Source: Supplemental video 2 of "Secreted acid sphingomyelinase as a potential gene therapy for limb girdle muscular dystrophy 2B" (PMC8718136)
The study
The authors work on limb girdle muscular dystrophy 2B, in which loss of dysferlin reduces secretion of the lysosomal enzyme acid sphingomyelinase (ASM). They apply purified human ASM (hASM) to cultured muscle cells and examine its effects on membrane repair, membrane shedding and several endocytic routes.

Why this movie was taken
It belongs to the test of caveolar endocytosis. A live mouse myoblast (C2C12) expresses caveolin-1 tagged with mRFP, shown in greyscale; bright puncta mark caveolae. It is filmed by confocal microscopy at the cell-coverslip interface (60x oil objective), 1 frame per second for about 3 min. The title card reads "Caveolin Mobility (hASM-treated)". The hASM dose in this experiment was 6 U/L; in the matching figure it was added at 60 s, but whether this movie is that same recording is not stated. The cell is not laser-injured in this assay. Single panel, with a printed clock and a 10 µm scale bar.

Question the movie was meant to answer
How do caveolin-1 puncta at the cell surface behave over time, and does adding hASM alter their movement or not?

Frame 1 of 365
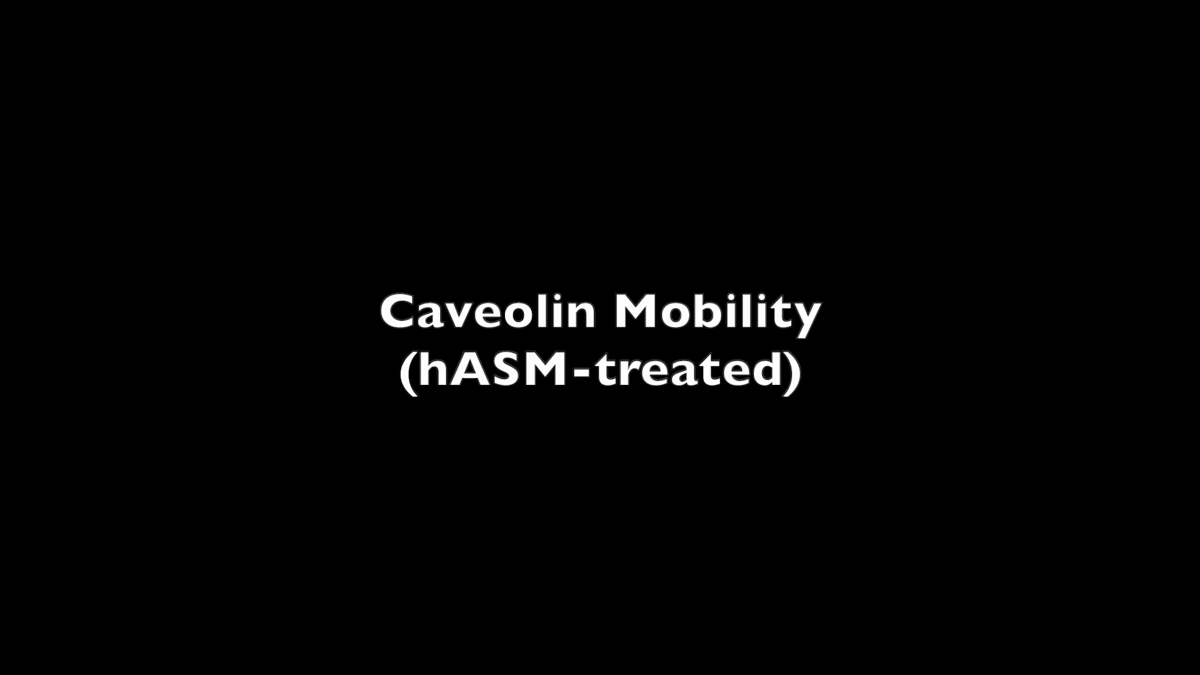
The system is the adherent surface of a live mouse myoblast, where caveolin-1 and cavin proteins shape cholesterol- and sphingomyelin-rich membrane into caveolae, flask-shaped pits roughly 60–100 nm across. In other cells, most caveolae stay nearly fixed for minutes, held by their coat, by EHD2 at the neck and by links to cortical actin. They also flatten when membrane tension rises. A minority bud and travel inward, some along microtubules; in one study about 5% of the caveolar pool was on moving endosomes [PMC4410672]. Whether dynamin cuts them free is disputed, since cells lacking it have normal caveolae [PMC9700719]. Caveolin-1-mRFP should report these behaviours as puncta that stay put, shift or vanish from the basal plane, although each punctum may be a cluster too small to resolve, and overexpressed caveolin can also label endosomes.

The experiment probes what acid sphingomyelinase does to this population. The enzyme cleaves sphingomyelin in the outer leaflet to ceramide, which can cluster lipids and bend membrane inward. Sphingomyelinase has been reported to trigger caveolar uptake even without a wound [PMC3776555], and added sphingomyelin holds caveolae at the surface [PMC7239661], so its removal might free them. Here the cell is not wounded, so injury should not confuse the reading.

The cell's state cannot be read yet: this frame is only the title card, "Caveolin Mobility (hASM-treated)". It names the treatment but not when the enzyme arrives, so the first cell frames should not be assumed to be an untreated baseline.

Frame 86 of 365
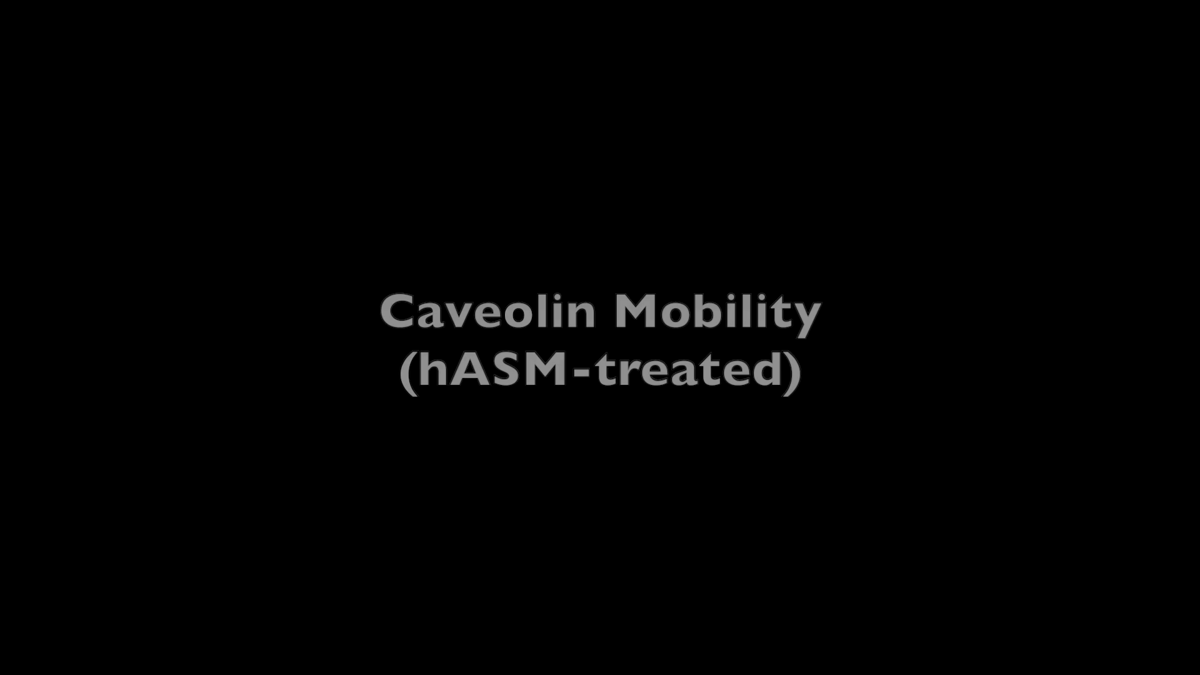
The myoblast has still not been shown: the title card is only fading out, so no caveolin-1-mRFP signal has been recorded on screen and nothing about caveolar behaviour can be read from this interval. These first 86 frames are not experimental time either, so the enzyme's action on the membrane should be timed from the printed clock once the cell appears.

When it does, the useful test is whether individual caveolin-1 puncta hold their positions from second to second, as anchored caveolae do in other cells, or whether more of them shift or leave the basal plane. If sphingomyelin cleavage to ceramide promotes caveolar uptake here, the change should probably build over tens of seconds across the adherent surface. A sudden loss of all puncta at once would more likely mean a focus shift.

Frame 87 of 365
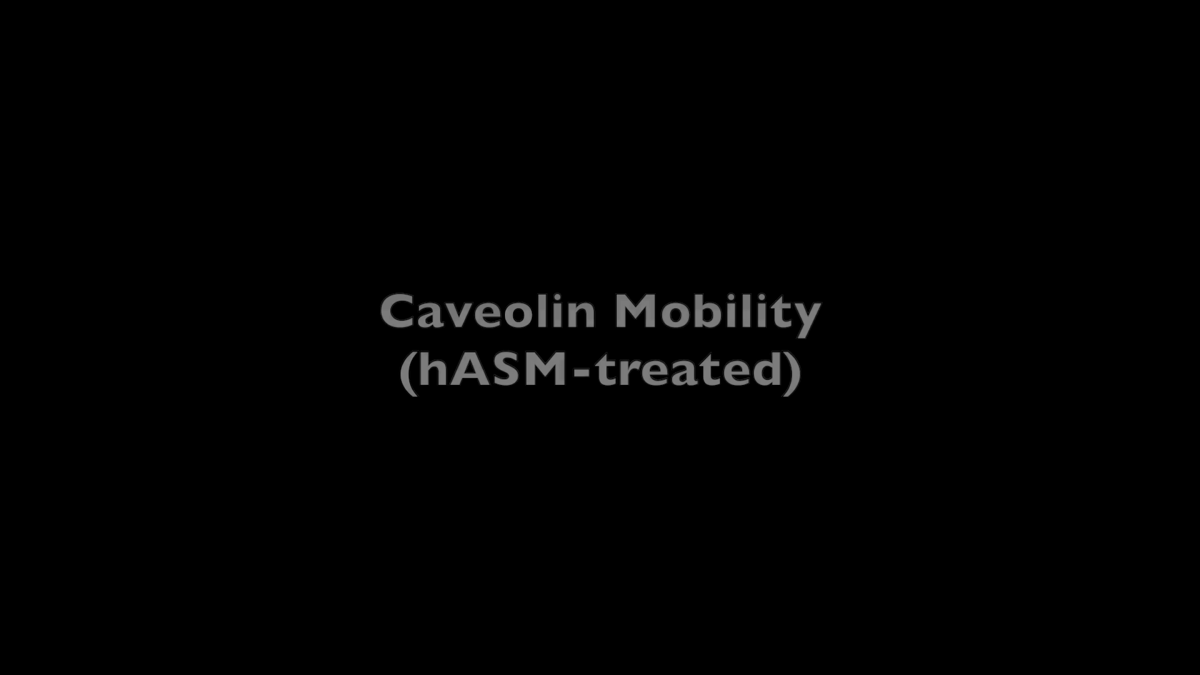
The myoblast is still not on screen: the title card has only faded a little further, so this interval carries no caveolin-1-mRFP signal and says nothing about whether caveolae are anchored, moving or being taken up. The expectations set out earlier remain untested, and the first cell frame with its printed clock will be the earliest evidence of how the puncta are arranged on the adherent membrane.

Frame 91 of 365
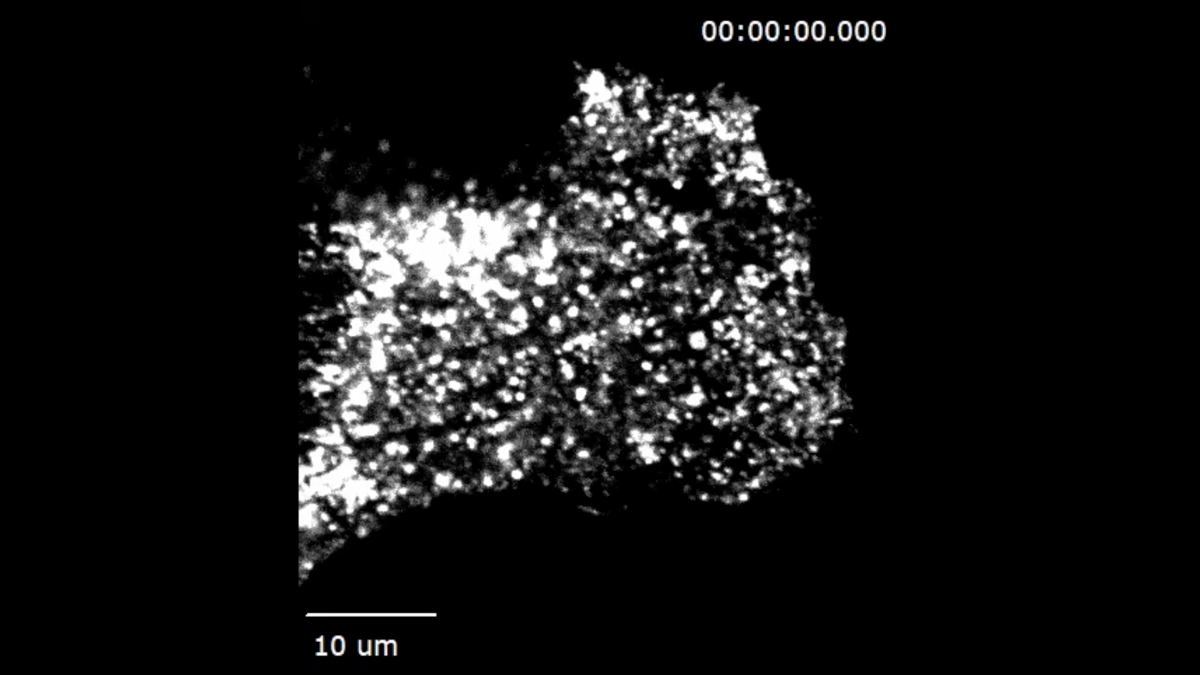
The myoblast keeps a dense caveolin-1 population on its adherent surface. At clock zero, caveolin-1-mRFP puncta cover the spread part of the cell right out to its ragged margin, and merge into bright patches in the part that continues out of view. Many puncta measure roughly 0.5–1 µm, well above a single caveola even after optical blur, so they are probably caveolar clusters or, in some cases, caveolin-loaded endosomes near the membrane; saturated display may enlarge them too. The merged patches could be crowded caveolae or intracellular caveolin pools close to the coverslip.

In the cell body, some puncta line up in oblique rows beside dark, caveolin-poor stripes. This would fit alignment along stress fibres, as in other cells, but actin is unlabelled here.

A single time point cannot show mobility or an hASM effect. The well-separated puncta in the spread region are the best ones to follow, since loss or displacement will be hard to detect within the merged patches.

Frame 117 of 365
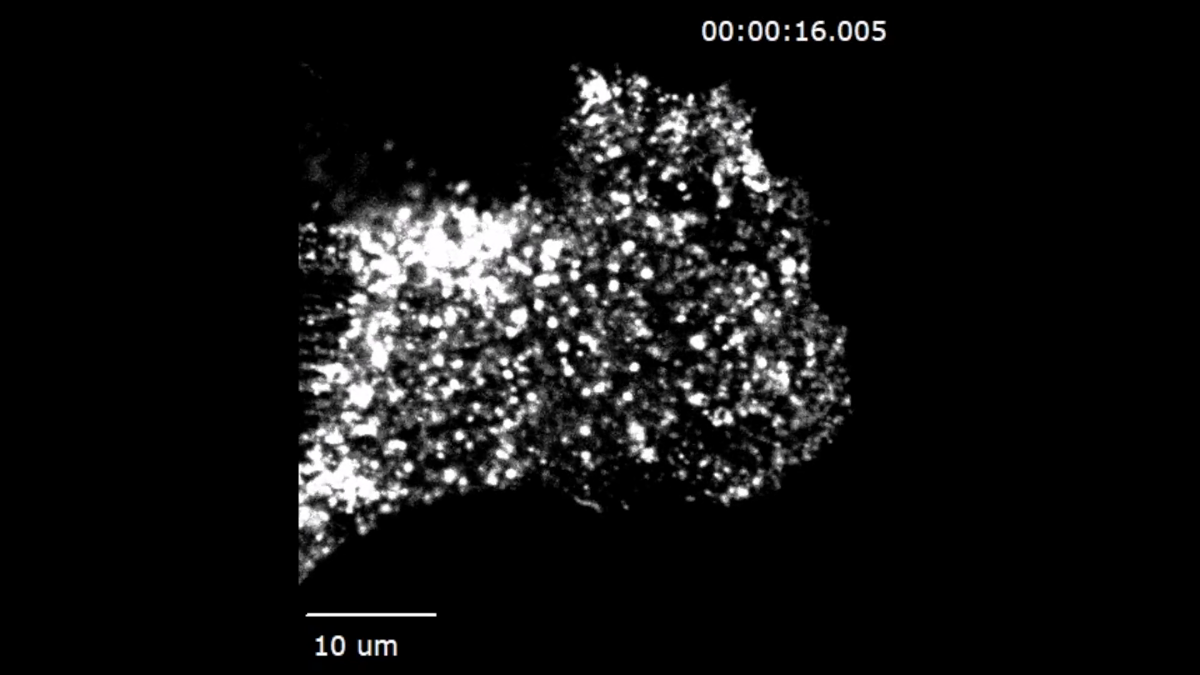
The myoblast holds much of its caveolin-1 in place while part of the population rearranges, so the adherent surface contains both stable and mobile structures. Over 16 s one large punctum in the spread region moves only about 0.1 µm, while a neighbour a few micrometres away shifts by about 0.9 µm within the first 8 s and then stops. Since the first stays put, this is not stage drift or whole-cell movement. The large one is probably an anchored caveolar cluster, and the mover a caveolin-bearing vesicle or endosome, or a loosely tethered cluster. Many smaller puncta cannot be matched confidently, so their changes could be lateral motion, exchange with the cytoplasm or flicker.

Nearer the lower margin, caveolin-1 outlines a ring nearly 2 µm across its outer edge, clear by about 5 s and still present at 16 s. It is too large for one caveola, so probably an endosome or a circle of clustered caveolae.

Puncta number and the cell margin show little net change, so there is no sign of mass uptake. Because the timing of hASM is unstated, this mobility cannot be assigned to the enzyme.

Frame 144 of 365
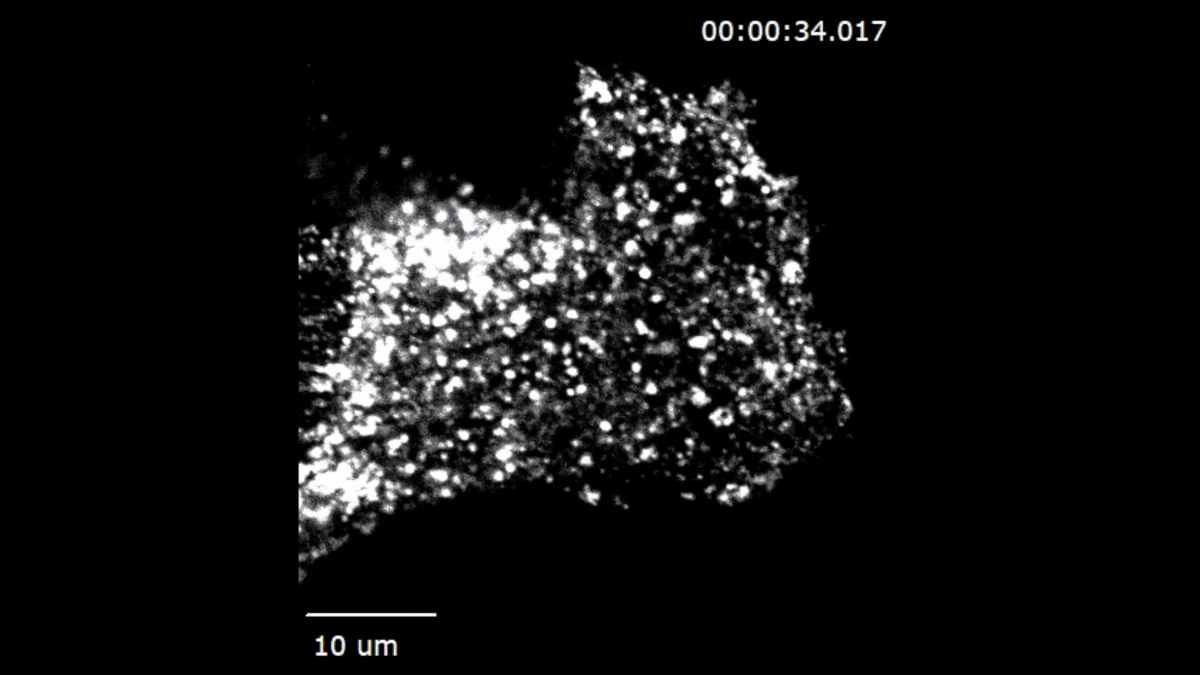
The myoblast continues to keep a caveolin-1 population that is anchored in part while neighbouring structures reorganise. The large punctum in the spread region and several smaller ones hold position to within a few tenths of a micrometre for 18 s, although the large one begins to lengthen; many dim puncta between them change too fast to match. The stable ones fit tethered caveolar clusters.

The ring near the lower margin also persists, now for about 29 s, so it is a lasting structure rather than a chance alignment. A second, fainter ring becomes clear in the upper spread region by about 25–28 s. These are probably caveolin-bearing endosomes near the membrane, though circles of caveolae remain possible.

At the lower edge, a thin caveolin-positive strand about 2 µm long widens into a shorter, broader patch on the same spot between about 20 and 23 s, possibly a membrane tubule or retraction fibre recoiling, or a fold spreading flat.

The upper lobe dims by roughly a fifth from its starting level, while the number of puncta across the spread region stays about the same. That fits bleaching better than uptake, and hASM timing is still unknown.

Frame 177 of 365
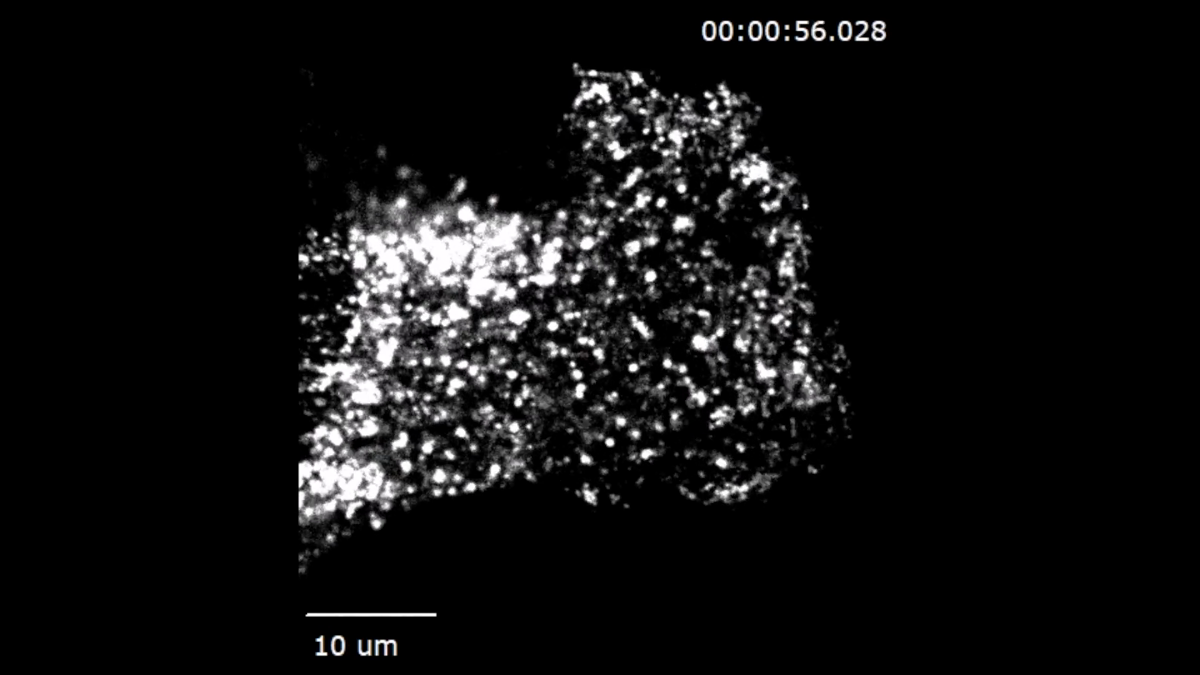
The myoblast keeps the same division between anchored and changeable caveolin-1. Several large puncta and a short rod in the spread region stay within about half a micrometre for 22 s, as expected of tethered caveolar clusters. The lower ring also persists: one side brightens and distorts and its hole is shallow at 52–56 s, yet it can still be made out about 50 s after it first became clear.

Other structures are less durable. The faint upper ring is no longer distinct by about 41 s. Beside the caveolin-poor zone, a compact spot gives way to a broader, dimmer patch by 45 s, which fades by 56 s. It could be an endosome leaving the focal plane or a cluster dispersing, and caveolin alone cannot prove uptake. Along the nearby margin, a caveolin-rich strip becomes a compact cluster by about 49 s, perhaps as the edge locally retracts or folds.

Just inside the lower outer margin, caveolin-1 starts to drop sharply from about 54 s, by roughly a third within a few seconds, while the rim beyond it hardly changes. This is a local loss from the basal plane, not bleaching. Elsewhere the number of puncta changes little, although their brightness continues to sink slowly. If this is the recording in the matching figure, with hASM added at 60 s, all of this precedes the enzyme.

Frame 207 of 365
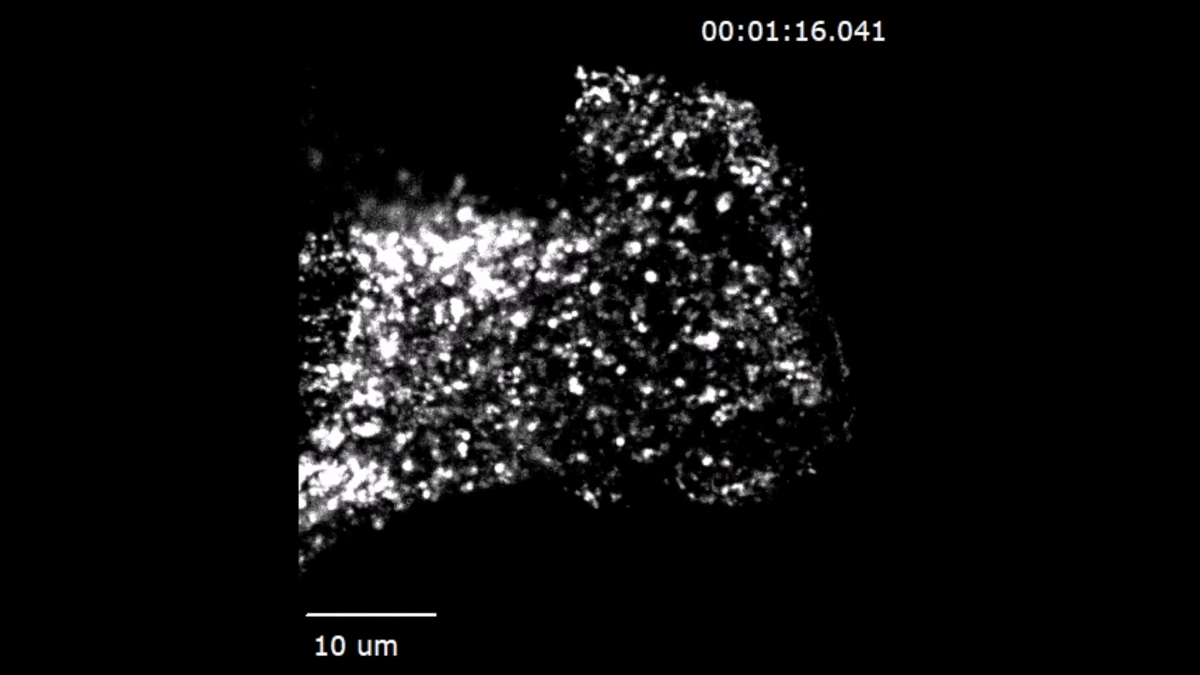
The myoblast has now met hASM: the on-screen cue appears at 60 s. This fixes the timing: the first minute is the untreated baseline, and its turnover cannot be an enzyme effect.

In the first 16 s of exposure, caveolin-1 is neither lost en masse nor set moving together. The pattern of puncta holds from second to second as well as it did before, so many clusters probably remain tethered. The large punctum of the opening frames keeps its site but joins signal beside it, making a patch 2–2.5 µm long from about 60–63 s. The lower ring becomes clear again, and the short rod shrinks. Beside the caveolin-poor zone, the patch that had faded gathers into a bright, compact body at nearly the same spot by about 66–70 s, so its earlier dimming was not a permanent departure; an endosome shifting slightly in depth or caveolae regrouping would fit. The cluster near the upper margin breaks into smaller elements.

Inside the lower outer margin, the local loss that began at about 54 s continues, leaving about a third of the signal of 50 s by 70 s, with caveolin-1 still tracing the rim. Because some two fifths of it had gone before the cue, the enzyme did not start it. Edge remodelling, membrane lifting from the coverslip or caveolar flattening are possible causes. Any ceramide-driven uptake is not yet distinguishable.

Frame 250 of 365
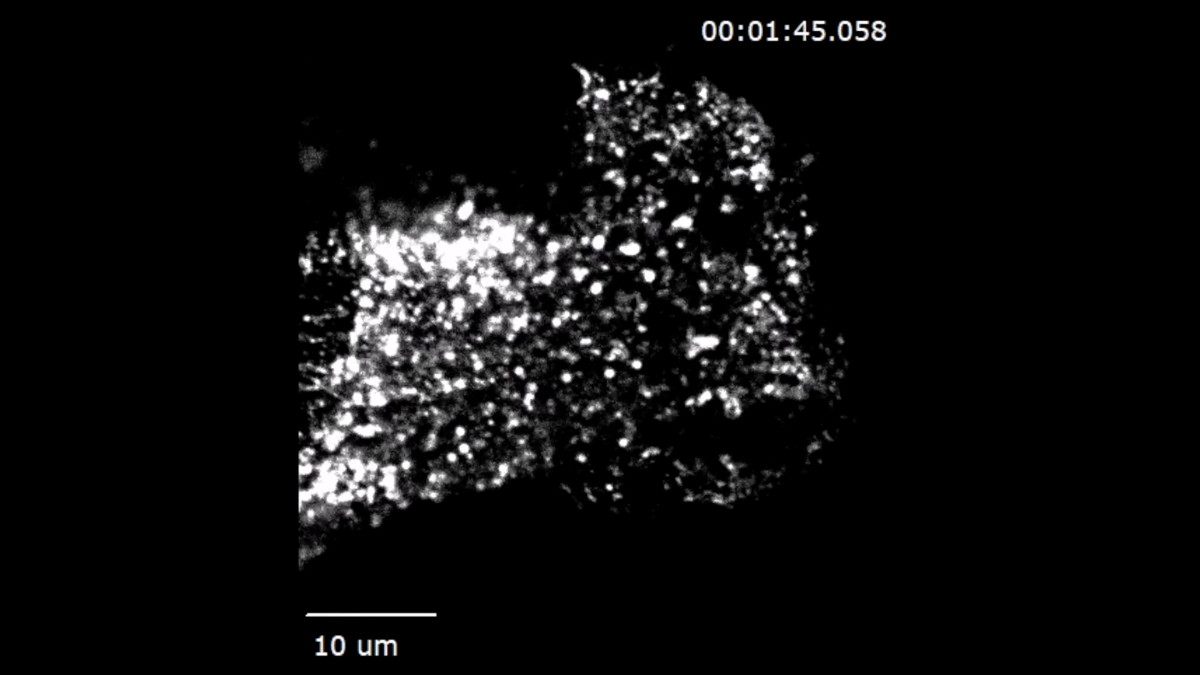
The myoblast keeps its most strongly anchored caveolin-1 clusters through about 45 s of hASM, while the population around them thins slowly. Several large isolated puncta and the elongated patch hold their places to within about half a micrometre. Between them, many small puncta fade and leave wider gaps by 105 s. The fading is no faster than in the untreated first minute, when the spread region lost about a third of its brightness, and an untreated companion cell also dims by about half over some 150 s. Bleaching and ordinary turnover can therefore account for much of it. Surviving puncta remain sharp, so defocus is a weak explanation. The band inside the lower margin, already mostly emptied by 70 s, is almost clear by 100 s.

Individual structures also turn over. The lower ring finally breaks up between about 80 and 88 s, having lasted some 75 s, and leaves scattered puncta. The compact body beside the caveolin-poor zone dims from about 81 s, and a bright punctum near the outer side brightens by 91 s.

The upper outer edge advances by about half a micrometre to 1 µm, and by 100 s a thin, faintly caveolin-positive process reaches past the upper margin, so the cell is probably extending there.

Ceramide-driven uptake or clustering could add to the loss, but nothing here requires it, and uptake itself is not shown.

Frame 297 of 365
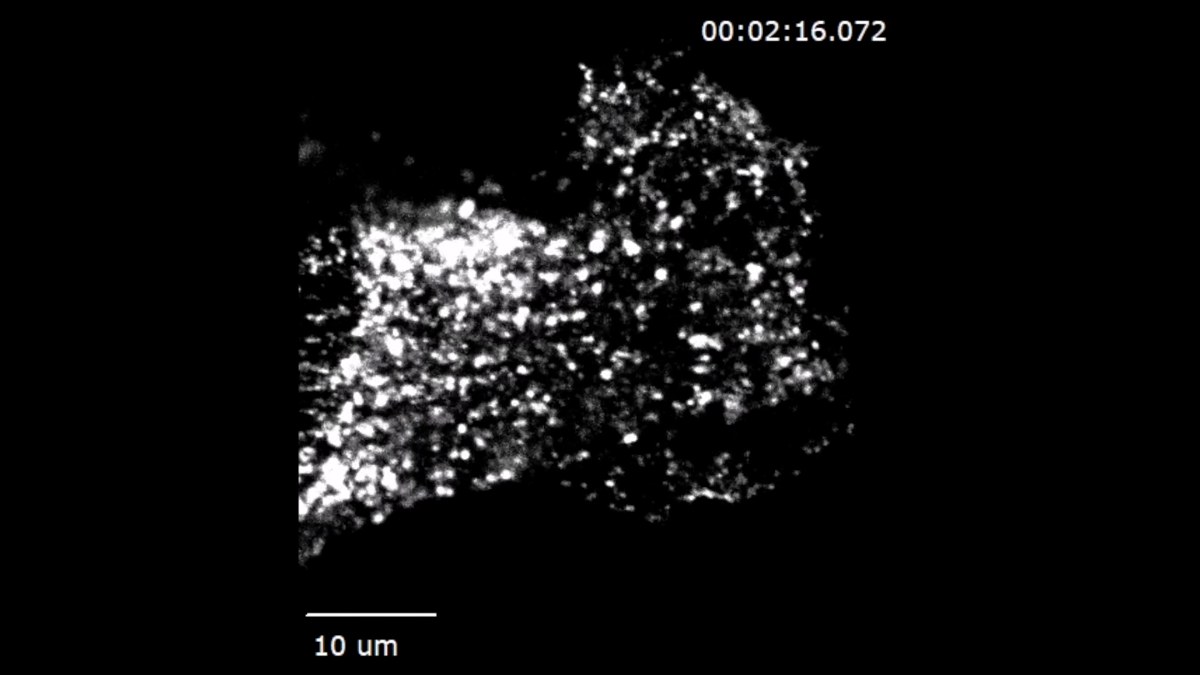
The myoblast keeps its main caveolin-1 clusters anchored after more than 70 s of hASM, so the enzyme has not mobilised the whole population. Several large puncta and the elongated patch stay nearly in place. One punctum, which had moved in the first seconds of the recording and then kept within about half a micrometre for nearly two minutes, shifts again by almost 1 µm between about 128 and 136 s. Such alternation between holding and stepping suggests a tether released, or a caveolin-bearing vesicle being carried along the cytoskeleton, and the same structure did this before hASM.

Beside the caveolin-poor zone, a compact body brightens by about 110–115 s, stretches by 125 s, then fades, while its larger neighbour gradually shrinks. Fission, dispersal or movement out of the focal plane could each explain this.

The cell pushes its margin outward. The thin process at the upper margin reaches about 3 µm beyond the earlier edge, the upper outer shoulder gains another 1–2 µm, and from about 110 s a few caveolin-1 puncta appear 2–3 µm beyond the old lower edge. Caveolin-bearing membrane therefore enters, or stays within, new protrusions. Edge advance at the shoulder had begun before hASM, so it need not be an enzyme effect.

The thinning reported earlier does not clearly progress, which weakens the case for steady ceramide-driven uptake.

